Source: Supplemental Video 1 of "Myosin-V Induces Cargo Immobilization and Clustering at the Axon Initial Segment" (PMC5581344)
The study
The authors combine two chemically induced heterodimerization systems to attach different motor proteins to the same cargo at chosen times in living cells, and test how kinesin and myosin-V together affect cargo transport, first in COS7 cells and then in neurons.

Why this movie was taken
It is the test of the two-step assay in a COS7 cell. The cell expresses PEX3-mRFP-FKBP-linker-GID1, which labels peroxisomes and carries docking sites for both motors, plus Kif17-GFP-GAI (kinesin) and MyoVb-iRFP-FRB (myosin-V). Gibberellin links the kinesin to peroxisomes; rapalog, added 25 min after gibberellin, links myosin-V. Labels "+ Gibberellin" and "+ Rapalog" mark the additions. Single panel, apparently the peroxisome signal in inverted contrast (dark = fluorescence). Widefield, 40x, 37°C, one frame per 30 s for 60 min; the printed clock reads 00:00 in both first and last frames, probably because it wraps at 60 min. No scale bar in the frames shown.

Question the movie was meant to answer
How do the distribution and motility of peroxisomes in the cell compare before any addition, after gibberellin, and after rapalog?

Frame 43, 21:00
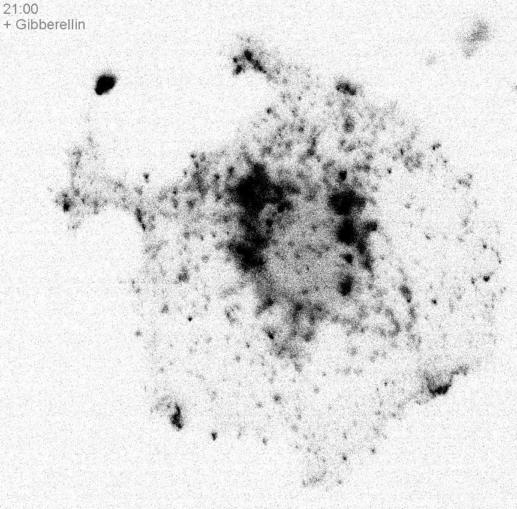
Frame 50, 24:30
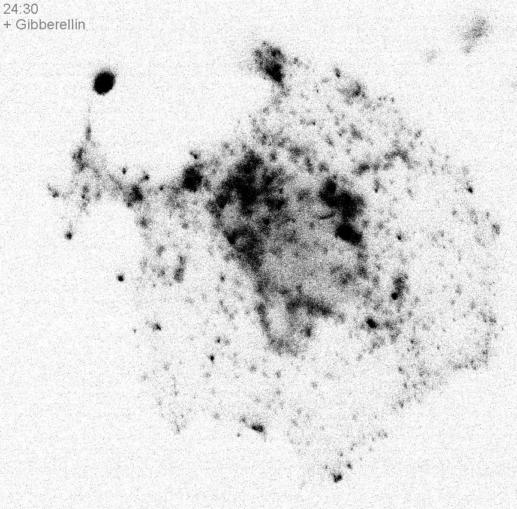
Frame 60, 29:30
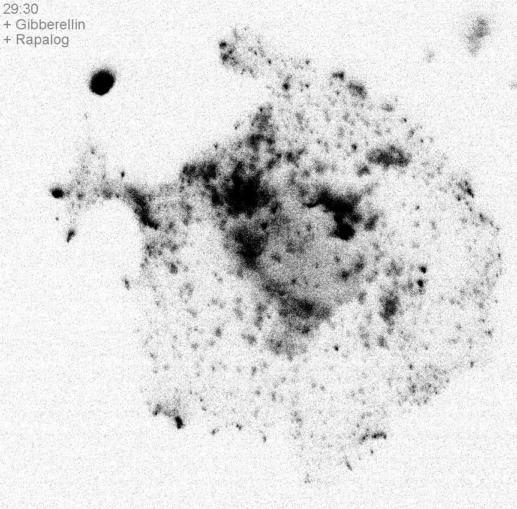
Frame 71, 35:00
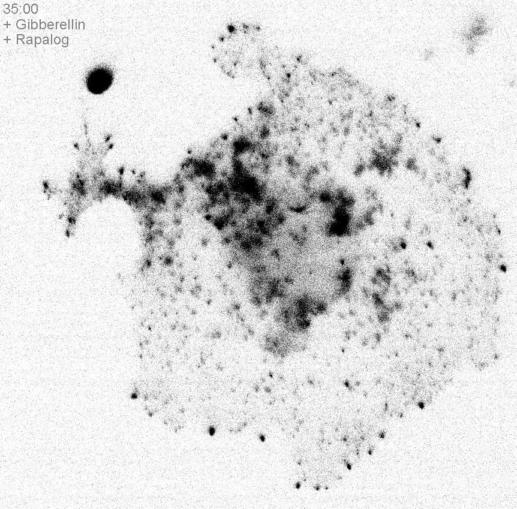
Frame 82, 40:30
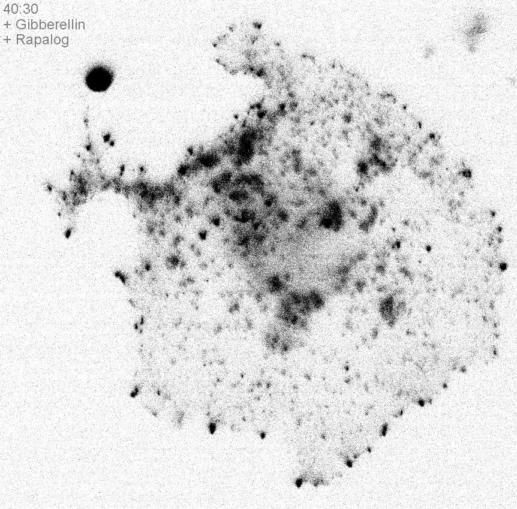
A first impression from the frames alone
Long-lived anchoring sites after rapalog appear at edge points that had already caught cargo under kinesin alone. Seen: around 21:00–24:00, before rapalog, compact spots sit at two points on the lower edge left of the lower tip. After 32:00, persistent spots occupy nearly the same two points. On the left margin, a spot present from about 12:00 to 20:00 is followed, from about 37:00–40:00, by a lasting spot close to the same place. This one appears to sit on a small outward point of the edge. Inference: myosin-V may stabilise cargo at pre-existing capture points, such as adhesions or retraction-fibre roots where microtubule ends are guided in and actin bundles converge, rather than capture cargo anywhere on the cortex. That would explain discrete spots instead of an even rim.

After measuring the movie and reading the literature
Myosin-V spots favour earlier kinesin stopping points
In one COS7 cell, the edge points where peroxisomes stayed after myosin-V was attached overlapped more than chance with points they had briefly visited under kinesin alone, but only 11 of 28 lasting points had a clear earlier history.

What is missing comes first. This is one cell in one channel, with no gibberellin-only COS7 movie and no adhesion, actin or microtubule label. The neuron movies could not test the point. Cause and mechanism are therefore untested.

Once kinesin is attached, peroxisomes reach the edge but do not stay. After rapalog recruits myosin-V, they settle as discrete spots. The first reader proposed that these spots form where kinesin had already brought cargo to rest.

The three named examples are real, 3 of 3. After correcting stage drift measured from an object outside the cell, each lies within about 4 px of its earlier position.

Around the main edge the pattern is a bias, not a rule. Twenty-eight lasting sites had been occupied 2.5 times more under kinesin than the same set slid along the edge, and no slide matched this. Yet only 11 of 28 had been filled at least 10% of the time, and 9 almost never. In reverse, 7 of 10 strong kinesin-phase sites were kept; three were not, and the conspicuous lower-left cluster also disappeared. Looser windows weaken the effect, especially for the late kinesin phase (p=0.02), and it is weak or absent without registration.

Along the edge, occupancy before and after rapalog correlates at 0.56, about as well as the two halves of the kinesin phase, 0.54. Persistence of edge spots rises from 0.33 to 0.71 per frame, although crowding contributes. The larger dwell ratio at lasting sites is inflated by how they were chosen.

Edge shape explains much of the overlap. Convexity predicts occupancy in both phases (0.62, 0.55), and 21 of 28 sites lie on the more convex half of the edge, though only 12 in the top quarter. Removing convexity leaves r=0.24, p=0.005, with some slides higher. Outward-running motors piling cargo at outward points, and myosin-V then holding it, would suffice. Adhesions or actin bundles remain a guess.

Figure 1C shows this cell and the text reports arrest near the cortex, but the radial kymograph and correlation index discard position along the edge. The paper already argues that myosin-V anchors cargo in actin-rich regions. Myosin-Vb tethering and delivery to adhesion-linked hotspots are known. What remains is a modest, single-cell measurement. The decisive test is the same analysis in the paper's 14 gib+rapa and 16 gibberellin-only cells, with paxillin and actin labelled in new ones.

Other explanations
These overlap with the best explanation, so the figures do not add to 100%.
1. Edge shape alone: cargo driven outward stalls at outward points in both phases, with no special capture structure. For: convexity predicts occupancy under gibberellin (r=0.62) and rapalog (r=0.55). Against: leftover r=0.24, p=0.005, which an imperfect outline could also produce. Untested: convexity-matched null. About 50% as the sole cause of the coincidence.
2. Myosin-V holds cargo anywhere on the cortex and spots coalesce. For: 17 of 28 sites had <10% earlier occupancy; 4 of 28 <10% in the loose test, as expected by chance. Against: no slid control matched the mean overlap. As the main cause about 20%; it may well account for the 9 sites with almost no earlier cargo.
3. Time alone: spots mature after 25 min of kinesin whatever is added. For: no gibberellin-only movie here. Against: lasting runs start at frame 61, the first frame after the label appears, at 13 of 28 sites; in the paper's group data motility stays high without rapalog (Figure 1E). About 8%.
4. Artefact of drift, outline or saturation. For: bulges made by spots could inflate convexity even in a median outline; the result depends on registration. Against: registration came from an object outside the cell; coincidence peaks at zero slide; no-ligand frames show none. About 7%.
5. Transport by myosin-V along actin bundles to the same points. Not separable at 30 s per frame without an actin label.

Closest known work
Nearest opened: PMC5581344 (source). Same: this cell, arrest near the cortex after rapalog, anchoring at specific locations (axon). Left as new: only the measured overlap, in one cell, between lasting edge sites and earlier kinesin-phase sites, and its link to convexity.
PMC2533098 (Provance 2008, passages opened): myosin-Vb as a dynamic tether of peripheral endosomes, with coalescence. Differs: no kinesin-first step or site mapping in the passages read.
PMC6605799 (Fourriere 2019, passages opened): KIF5B-dependent carriers reach secretion hotspots beside focal adhesions. Differs: exocytosis, no imposed myosin-V.
PMC2749942 (Cai 2009, passages opened): KIF17 motors in COS cells use dynamic and stable microtubules. Differs: no edge sites in the passages read.
Abstract openings only: PMC4131108 (describes cooperative capture, melanosomes), PMC7112953 (myosin-V anchoring against kinesin in the oocyte), PMC6669925 (actin patches and lysosomes in dendrites).
Kapitein 2013, cited by the source for myosin-V attenuating kinesin-driven cargo in COS7 cells, did not appear in my searches and was not read; it could contain the same result.

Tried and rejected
Strict claim that lasting sites generally had earlier cargo: rejected (11 of 28 >=10%). 
Unregistered profiles: no clear match; stage drift was then measured. Same-test control early vs late rapalog gave r=0.50, so the method could detect stable sites. 
Earlier occupancy vs onset time of later filling: rho=-0.21, p=0.28, n=28, not significant. 
The 16-fold run-length ratio is not used as an estimate, because sites were selected for long later occupancy. 
Video2 site test discarded: sites occupied before ligand, debris in mask. 
Not run: convexity-matched null per site, null for the reverse test. Cannot be run: other cells, gibberellin-only movie, paxillin, actin or EB3 imaging.

